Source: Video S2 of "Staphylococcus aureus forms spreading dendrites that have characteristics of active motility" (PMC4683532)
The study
The authors spot S. aureus cultures onto soft agar motility plates and use microscopy to examine how colonies expand and form dendrites (finger-like branches). Earlier work described passive spreading over soft agar, aided by secreted surfactants.

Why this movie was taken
It is one of three time-lapses at different colony ages, this one about 5-8 h after inoculation, on a plate wetter than at later times. The strain should be wild-type Newman, used for all time-lapse work. There is no fluorescent marker: this is greyscale transmitted light microscopy, single panel, of a 6 cm plate at about 35 °C. The authors call a phase-bright core of grouped cells with a tail of cells a 'comet'. The text does not identify the bright irregular line in the first frame. Frames were taken one per second; for this set, 32 s of video is given as 30 min of real time (stated for the companion movies). No clock or scale bar; exact start time and colony direction are not given.

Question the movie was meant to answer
How do the cells in the core, the tail and the surroundings move over time, and do they move alike?

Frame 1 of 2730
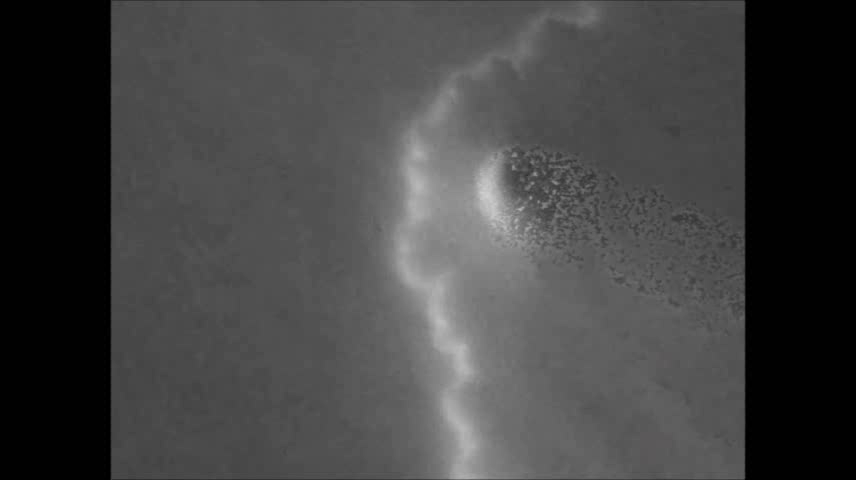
Staphylococcus aureus is a roughly 1 µm coccus with no flagella, so on soft agar it has been thought to spread passively: growing cells push outward over a wet surface, helped by surfactants such as the phenol-soluble modulins, which other work shows are secreted under Agr quorum-sensing control and lower surface tension. Here the cells are organised as a comet. Grouped cells form a compact core, phase-bright along one edge, probably because they are piled up or held under a curved cap of fluid or slime. Behind it a tail of cells and small clusters thins with distance, as expected if the core had moved and shed cells, although one frame cannot show that.

The core's bright edge faces an irregular bright line that could be the edge of a liquid or surfactant film, or of a thin colony layer; its identity is unknown. Beyond it the close-up resolves no distinct cells, so that surface is probably bare agar or carries only a thin layer.

The movie tests whether core, tail and surroundings move alike. Fluid flow alone should carry neighbouring free cells along together, whereas a core advancing while its tail stays put would need another explanation, such as cohesion or local force within the core. No movement can be judged yet.

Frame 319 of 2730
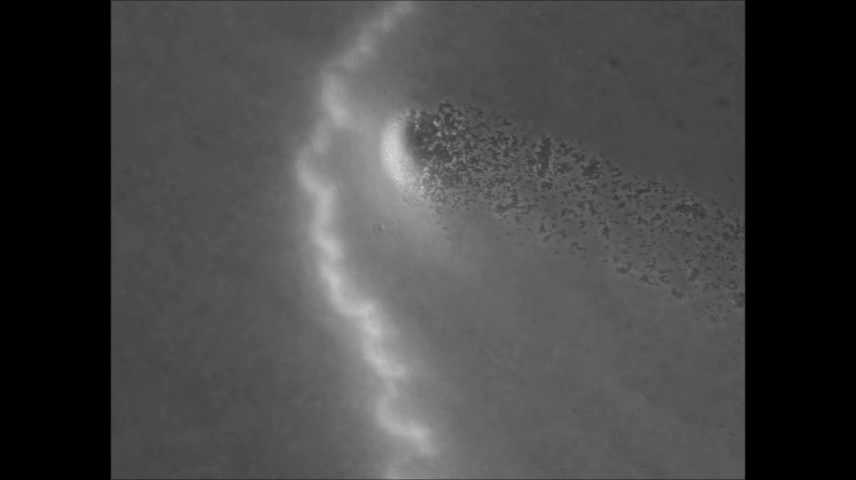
The comet core travels while its tail stays where it was laid down, so these cells do not move alike. The core advances by roughly its own width in about five minutes, while older tail clusters shift only about a tenth as far. They share that small slip with the surrounding agar texture, so it is slow drift of the whole plate or stage rather than cell movement. Cells and clusters left behind the core stay put and lengthen the tail, which supports the earlier idea that a moving core sheds it.

The bright line advances too, changing shape but staying a similar distance ahead of the core. By the end the core's rim has passed the place where the line stood at the start, so the line reaches each stretch of surface before the cells do. This favours the edge of a spreading fluid film. Secreted surfactant could be wetting the agar ahead, though the frames cannot show whether film draws core or core drives film.

Stationary tail cells argue against a uniform current. They may instead be stuck to the agar or stranded in thinner fluid, so passive transport of the core is not excluded.

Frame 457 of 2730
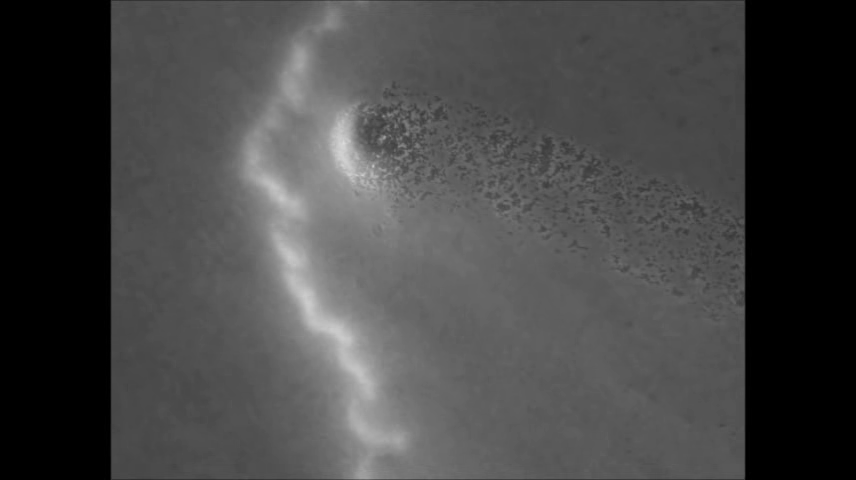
The core keeps travelling at a steady pace as a cohesive unit, covering a little over half its own width, while older tail clusters hold their places. Core and tail still do not move alike.

The bright line now gives better evidence that comet and film are coupled. Its section directly ahead of the core advances about as far as the core does, keeping a nearly constant gap, whereas a section well to the side moves only about half as far, so the front sharpens into a bulge ahead of the comet. Possibly surfactant or fluid is concentrated around the core and wets the agar fastest there. A locally faster film drawing the core along would look the same.

Just behind the core, where fine cells were densely packed, sparser clusters with gaps now remain. Some cells therefore probably keep following the core or gather into clumps before the rest settle. Shedding seems gradual, perhaps as cells lose contact with the core or its fluid thins.

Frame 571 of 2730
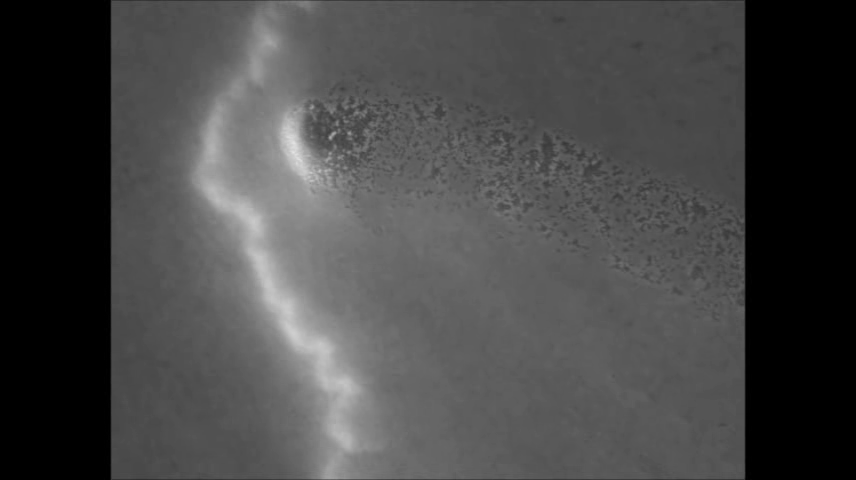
The core keeps moving steadily as one cohesive body, again by just over half its width, while older tail clusters stay fixed to their places on the agar. Its course has also turned: it now heads at an angle to the older tail, so the stationary tail records a curving path. The ground the dense core occupied now holds only sparse, fine cells, so most of the core's cells probably travelled on together and only a minority were left, held together perhaps by adhesion, slime or a shared fluid cap.

The line ahead keeps its gap from the core, and its broken, notched stretch beside the core joins into a smoother front. Such smoothing fits a liquid edge that catches on the agar, then releases under surface tension. One flank now keeps pace with the core while the far opposite flank still lags, which weakens my earlier idea that wetting is fastest only around the comet. A broader, uneven film advance could contribute, and which one drives the other remains unresolved.

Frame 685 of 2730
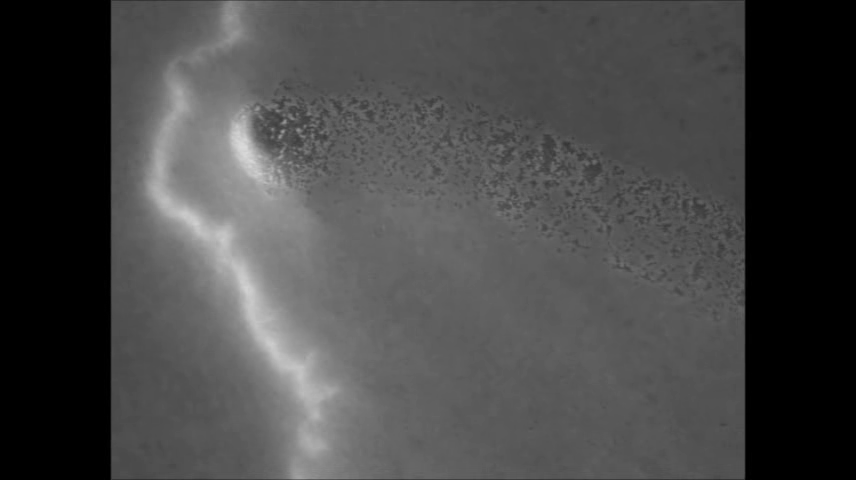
The core keeps its even pace and cohesion, moving about half its width while the recognisable tail clumps stay fixed. It holds its new heading without turning further, and a thin, patchy layer of cells now lies where its dense rear had been. Core cells evidently keep parting from the group, yet the core shows no obvious shrinkage. Loss may be slow, or division might partly replace it, though no division can be resolved.

The line directly ahead matches the core's advance and keeps the gap. On the flank away from the older tail, a section goes further and widens the pointed bulge into a blunt lobe, while the opposite, distant flank lags. Fast advance is therefore neither uniform nor confined to the point nearest the core, as expected of a fluid film wetting uneven agar. Backward-pointing spurs at the line's recesses could mark sites where that edge catches, or where neighbouring lobes meet. The coupling persists, but leader and follower remain undecided.

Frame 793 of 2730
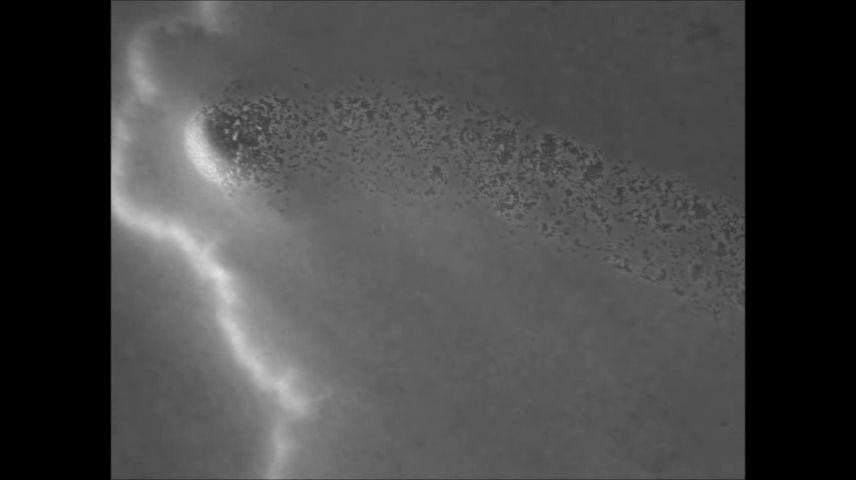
The core still advances as one cohesive group while the tail stays put, so the two continue to move differently. It covers about half its width without stopping, and older tail clumps keep their places on the agar. Where its rear had been, fine cells and small clumps now lie behind it. The core's bright leading rim looks finely grained, which suggests packed cells sit within it, although a curved fluid cap could still add to the brightness.

The line ahead roughly keeps pace, with the gap slightly narrower at most. Its lobe broadens on both flanks of the comet, while the most distant stretch again moves only about half as far. The spurs shift forward with the line, and the one nearest the core smooths away. That weakens my idea that they mark fixed catching sites; they are more likely cusps between spreading lobes, rounded off by surface tension. This fits a fluid film spreading outward around the comet, but does not show whether it pulls the core or is fed by it.

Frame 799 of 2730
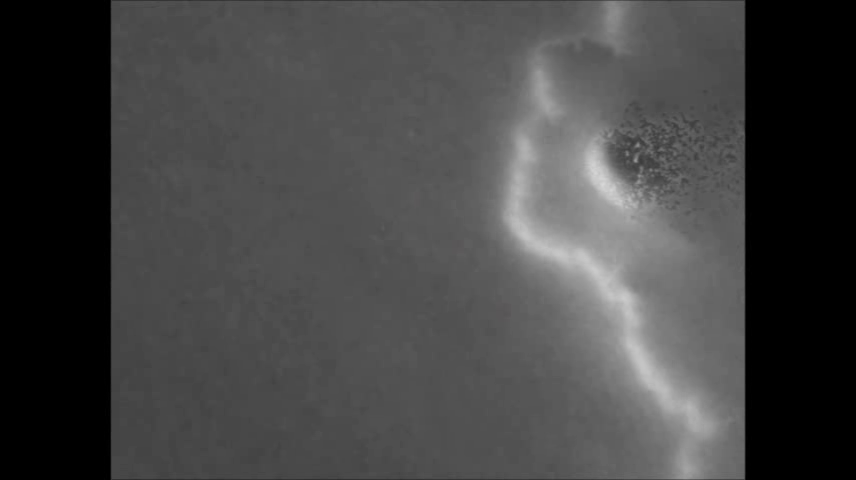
The comet has not leapt backward: the field of view was moved to follow it, probably at a break between recordings. Core, bright line and spurs all shift together by nearly the same amount in a single step, then hardly change. Their shapes and spacing are preserved, so any gap in time was probably short compared with the minutes the core needs to cover half its width. No new cell movement can be read from this interval.

The new view does show the full front of the lobe, previously cut by the field edge, as a continuous boundary wrapping around the core. Beyond it lies a broad stretch with only faint mottling and no resolved cells, supporting the idea that the comet is entering bare agar or a very thin layer. Most of the older tail is now out of view, so its immobility must next be tested on freshly left cells, while the surface ahead can show whether film or core arrives first.

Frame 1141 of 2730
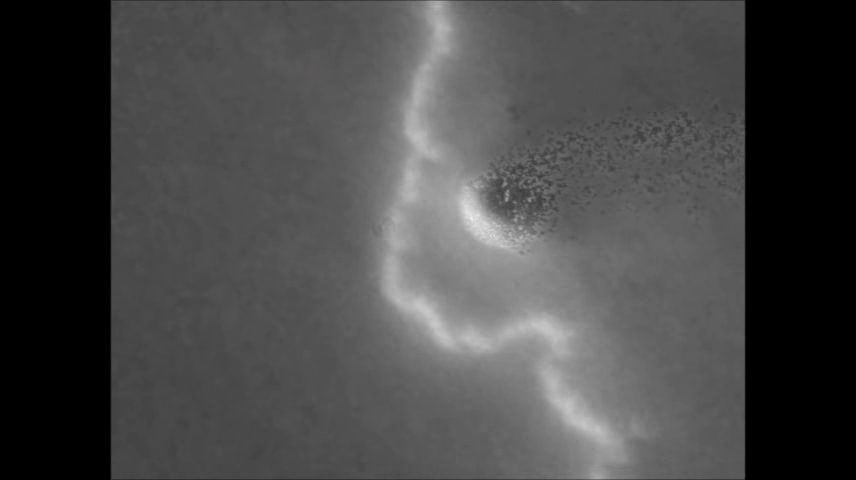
The comet core keeps moving as one body at much the same pace, covering about one and a half of its widths, and it bends gradually toward the flank where the lobe ahead is expanding most. The line stays about as far from the core's leading edge, but the gap widens on that expanding flank and narrows slightly on the other. The film edge therefore reaches new surface first and the core steers toward the wider side. This makes it more plausible that the film guides the core, although core-fed fluid escaping more easily that way would give a similar shape.

Freshly left cells pass the immobility test: tail clumps keep their places while the core moves away, leaving a patchy trail through its former position. The core shows no clear shrinkage, so loss still seems slow.

The film edge advances unevenly. It smooths beside the comet, while a deep recess forms between the growing lobe and a slower neighbouring stretch, probably reflecting local differences in wetting or fluid supply.

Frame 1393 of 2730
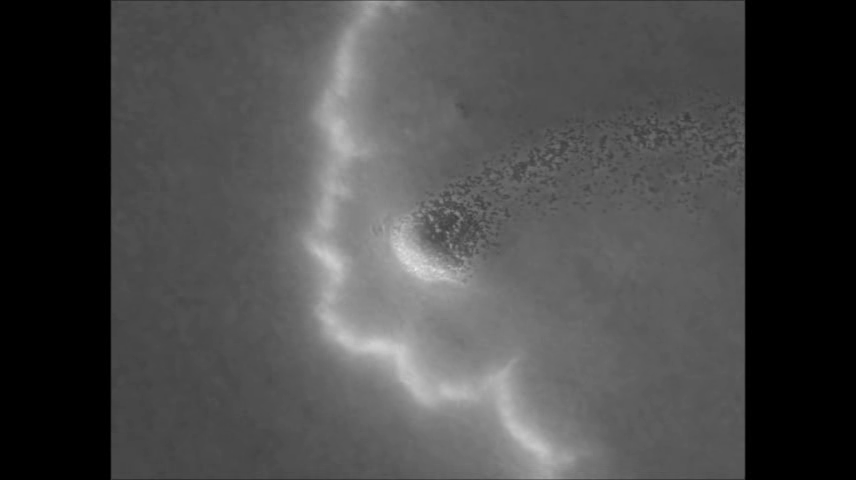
The core still travels as one group, by a little under its own width, while recognisable tail clumps hold their places and newly left cells extend the curving trail. It now covers only about three-quarters of the distance per minute that it did before, and the gap to the bright line begins to widen. The film edge is therefore not simply tied to the core's pace. It still reaches new surface first, which is consistent with fluid preparing the agar ahead of the cells, without showing that the film pulls them.

A small, faint dark patch beside the comet, possibly another cell group, also moves forward, more slowly than the core and without turning as the core does. If it is cells, motion is not exclusive to the core, and local flow or differing attachment could explain the different speeds.

The distant flank beyond that patch no longer lags but keeps pace, so film speed varies over time. Near the comet, a new notch divides the expanding lobe and the older recess tightens into a cusp. My earlier report of smoothing beside the comet no longer holds; uneven wetting is roughening the edge again.

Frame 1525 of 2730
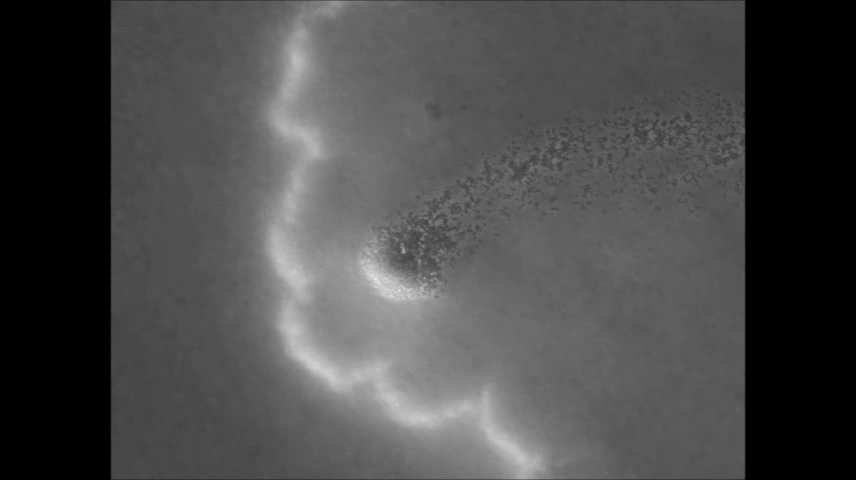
The film edge slightly outpaces the comet, so the two are less tightly coupled than before. The core moves by a little under half its width, while the line ahead and beside it goes further and the gap widens. An edge that outruns the core is hard to explain by the core simply pushing it, though surfactant could still spread ahead from the core.

The fastest advance has passed to the flank that once lagged, while the lobe that had been expanding most slows. The core has not turned toward that faster edge, which weakens my idea that it steers toward wherever the film spreads fastest. The edge becomes scalloped, with rounded lobes meeting at sharpening cusps, probably through uneven wetting.

Along its heading, the core's rim now stands about where the line stood six minutes earlier, so cells enter ground the film wetted well before. Tail clumps stay put. The dark patch again moves forward and leaves a small dot in its track. No dot was visible there before the patch passed, so a shed clump is more likely than an older surface mark, which in turn favours the patch being cells.

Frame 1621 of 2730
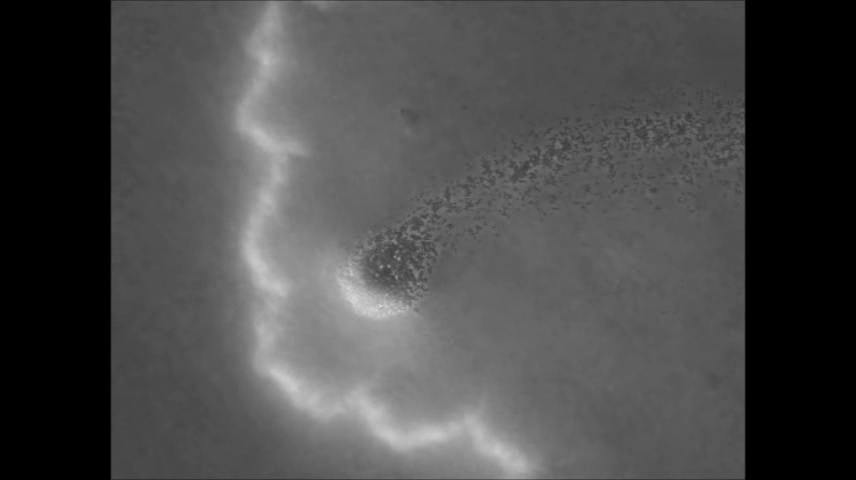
The comet core keeps travelling as one group, by about a third of its width, and holds its diagonal heading although the front's far flank still advances quickly. That again speaks against the core simply steering toward the fastest film edge. Older tail clumps stay fixed, and the core's rear leaves a narrower streak of cells, so it keeps shedding a minority.

The film edge behaves differently from place to place. The recess facing the core's bright rim advances further than the neighbouring lobe and becomes shallower, and the next cusp shortens too. On the far flank, a cusp instead lags and lengthens. Surface tension could fill the recesses, perhaps with fluid or surfactant supplied from near the core, but supply cannot be seen.

The dark patch now moves almost as far as the core, while the small dot behind it stays put, as the tail does. If the patch is cells, a shared forward flow could carry both groups, with stationary material stuck to the agar.

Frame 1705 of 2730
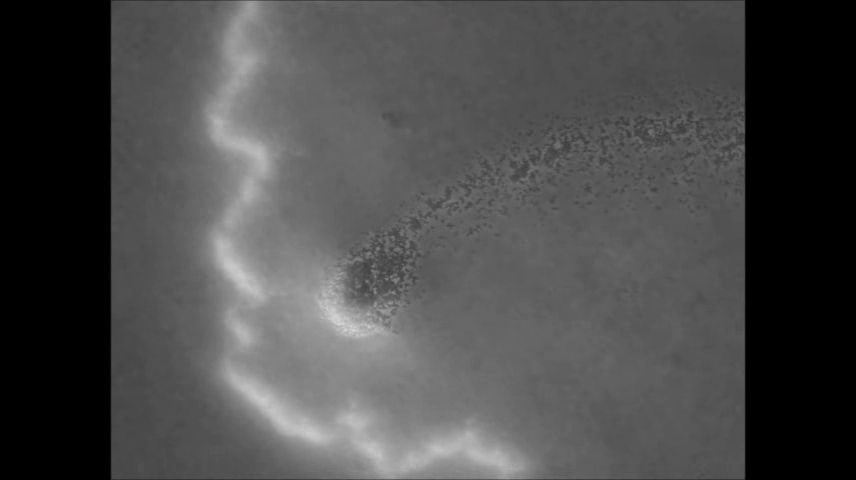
The comet core still travels as one group, by about a third of its width along the same diagonal, while older tail clumps hold their places. The core's rear tapers into the narrow trail, with sparser cells where the dense mass had been, so most cells stay together while a few settle.

The film edge advances at least as far as the core on most stretches, so the gap holds or widens slightly. My note that the recess facing the core was filling in did not hold: its upper cusp lags the lobes on either side, and the line there breaks into a short segment. Film thickness or wetting probably varies locally, although a broken bright line need not mean broken fluid.

The dark patch moves only about two-thirds as far as the core and heads more directly toward the front, while the dot behind it stays fixed. If the patch is cells, a single uniform current cannot explain both paths; locally diverging flow or different drag on each group could.

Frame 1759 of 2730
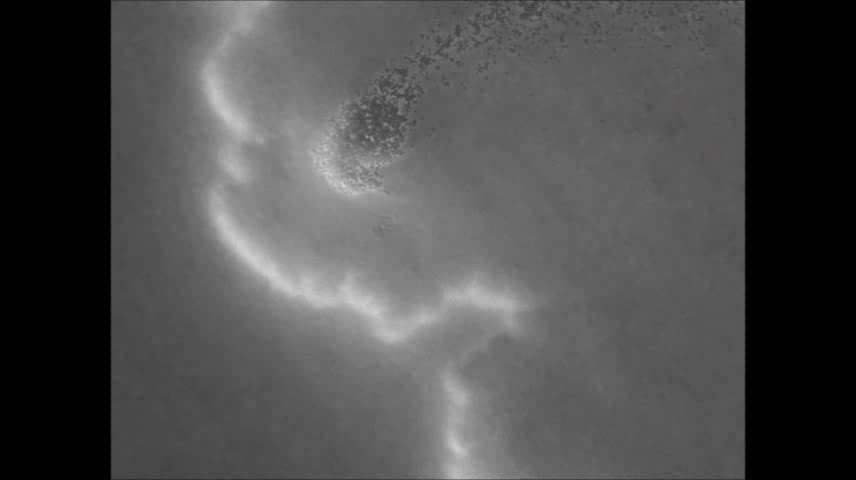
The comet core keeps moving along its diagonal as one group, covering only about a fifth of its width before the field is moved to follow it, so its sudden apparent retreat is not cell movement. Before that move, older tail clumps stay fixed. The core's bright rim changes from a sharp crescent into a broader, dimmer, grainier band. This begins before the field moves, so refocusing at that moment is not the cause. Packed cells there may be spreading into a flatter layer, or the fluid cap may be thinning.

The film edge advances about as far as the core, so they remain coupled. Between core and edge, the cusp shortens, probably as surface tension and spreading fluid fill the recess.

The new view shows that the front folds into a deep inlet, probably of bare agar, between the comet's lobe and a neighbouring one. The neighbour's edge has no comet in view, so a visible core may not be needed everywhere for film spreading. A faint ringed spot ahead of the core belongs to the optics, since it keeps its place in the image when the field moves, so it is not a cell group. The dark patch is now out of view.

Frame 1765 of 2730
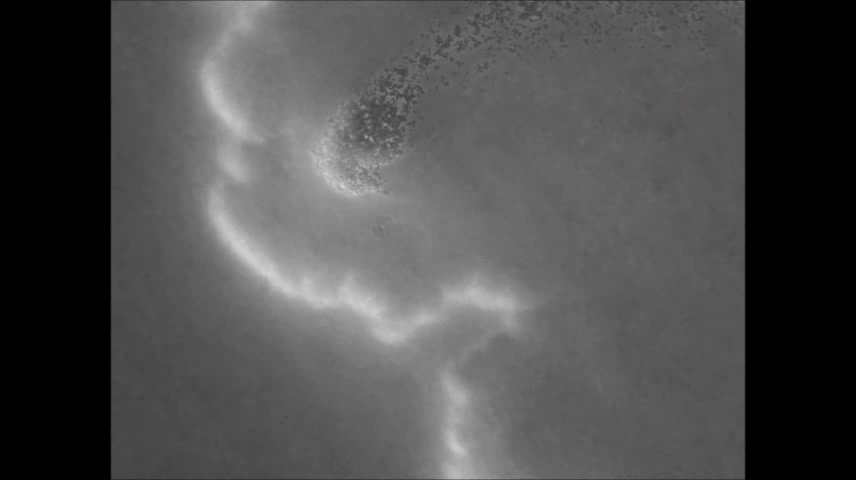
The comet and the film edge barely change, as expected for an interval of only about six seconds when the core needs minutes to cover half its width. Any advance of the core is at most a sliver, and the tail clumps, the lobes and the deep inlet keep their shapes and spacing. The absence of any sudden slip or rearrangement fits slow, continuous creep of the core and gradual wetting.

The core's leading rim stays broad and grainy, with many fine cells resolved in it, so that appearance was not a momentary flicker. It had already begun before the field was moved, which makes loosening or flattening of the packed cells more likely than refocusing.

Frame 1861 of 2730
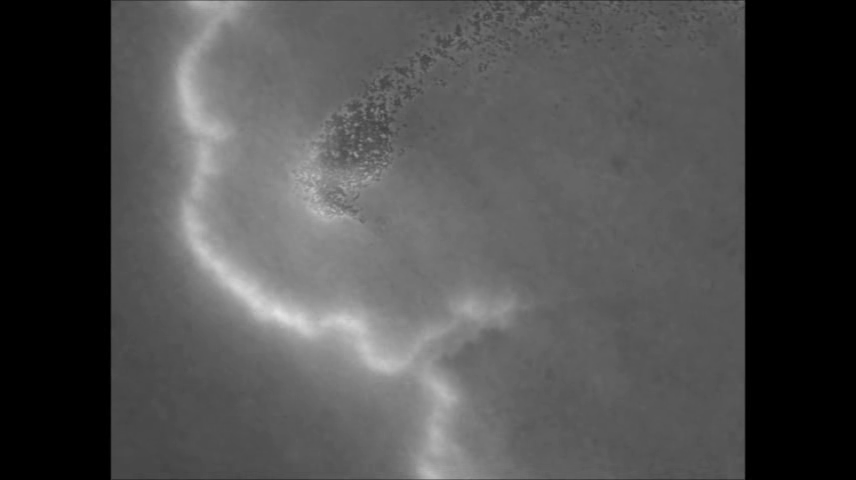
The comet core keeps creeping along its diagonal as one group, by about a third of its width, while tail clumps hold their places and its former rear thins into sparse cells. The core now looks slightly slimmer, so shedding may be starting to outpace division. Its front stays grainy and becomes more uneven, with small clumps and a trailing point. A single refocusing step therefore does not explain it well, and local loosening or thinner fluid is more likely.

On the open surface to one side of the trail, two faint dark clumps drift steadily toward it, faster than the core moves and across the trail's axis. They may be cell groups or other material carried by fluid. If so, a current is entering this area from the side, separate from the comet's own advance.

The film edge advances about as far as the core. The broken stretch facing the core joins into one line, as expected if fluid fills the recess. Across the deep inlet, the comet's lobe and its neighbour approach until they almost touch, nearly enclosing a pocket of probably bare agar. Merging film lobes, not only cells, could therefore shape the colony margin.

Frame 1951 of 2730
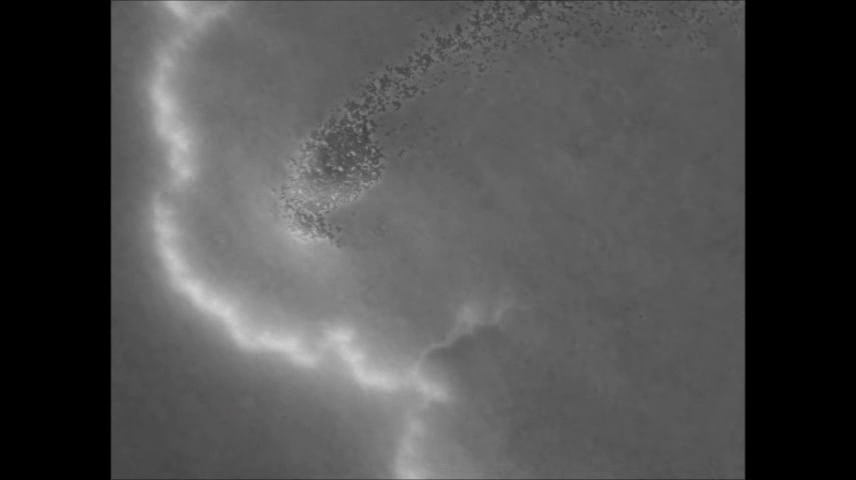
The comet core keeps creeping along its diagonal as one group, by about a third of its width, while tail clumps stay put. Its grainy leading zone now reaches further back along one flank, so loosening or thinning at the front probably continues. The forward point still hooks out from the core, and a few faint cells stay on the agar beside its former position, so this point may shed cells as the rear does.

The film edge moves as far as the core, slightly further to its side. My note that the stretch facing the core had joined into one line did not last: its two halves are offset and the line is broken again. The next recess also sharpens into a cusp, so wetting remains locally uneven.

At the deep inlet, the comet's lobe and its neighbour now share an almost continuous outer front. Behind it, the inlet narrows and its bright border thins and dims, as expected if fluid is closing over the pocket, although a dark strip remains.

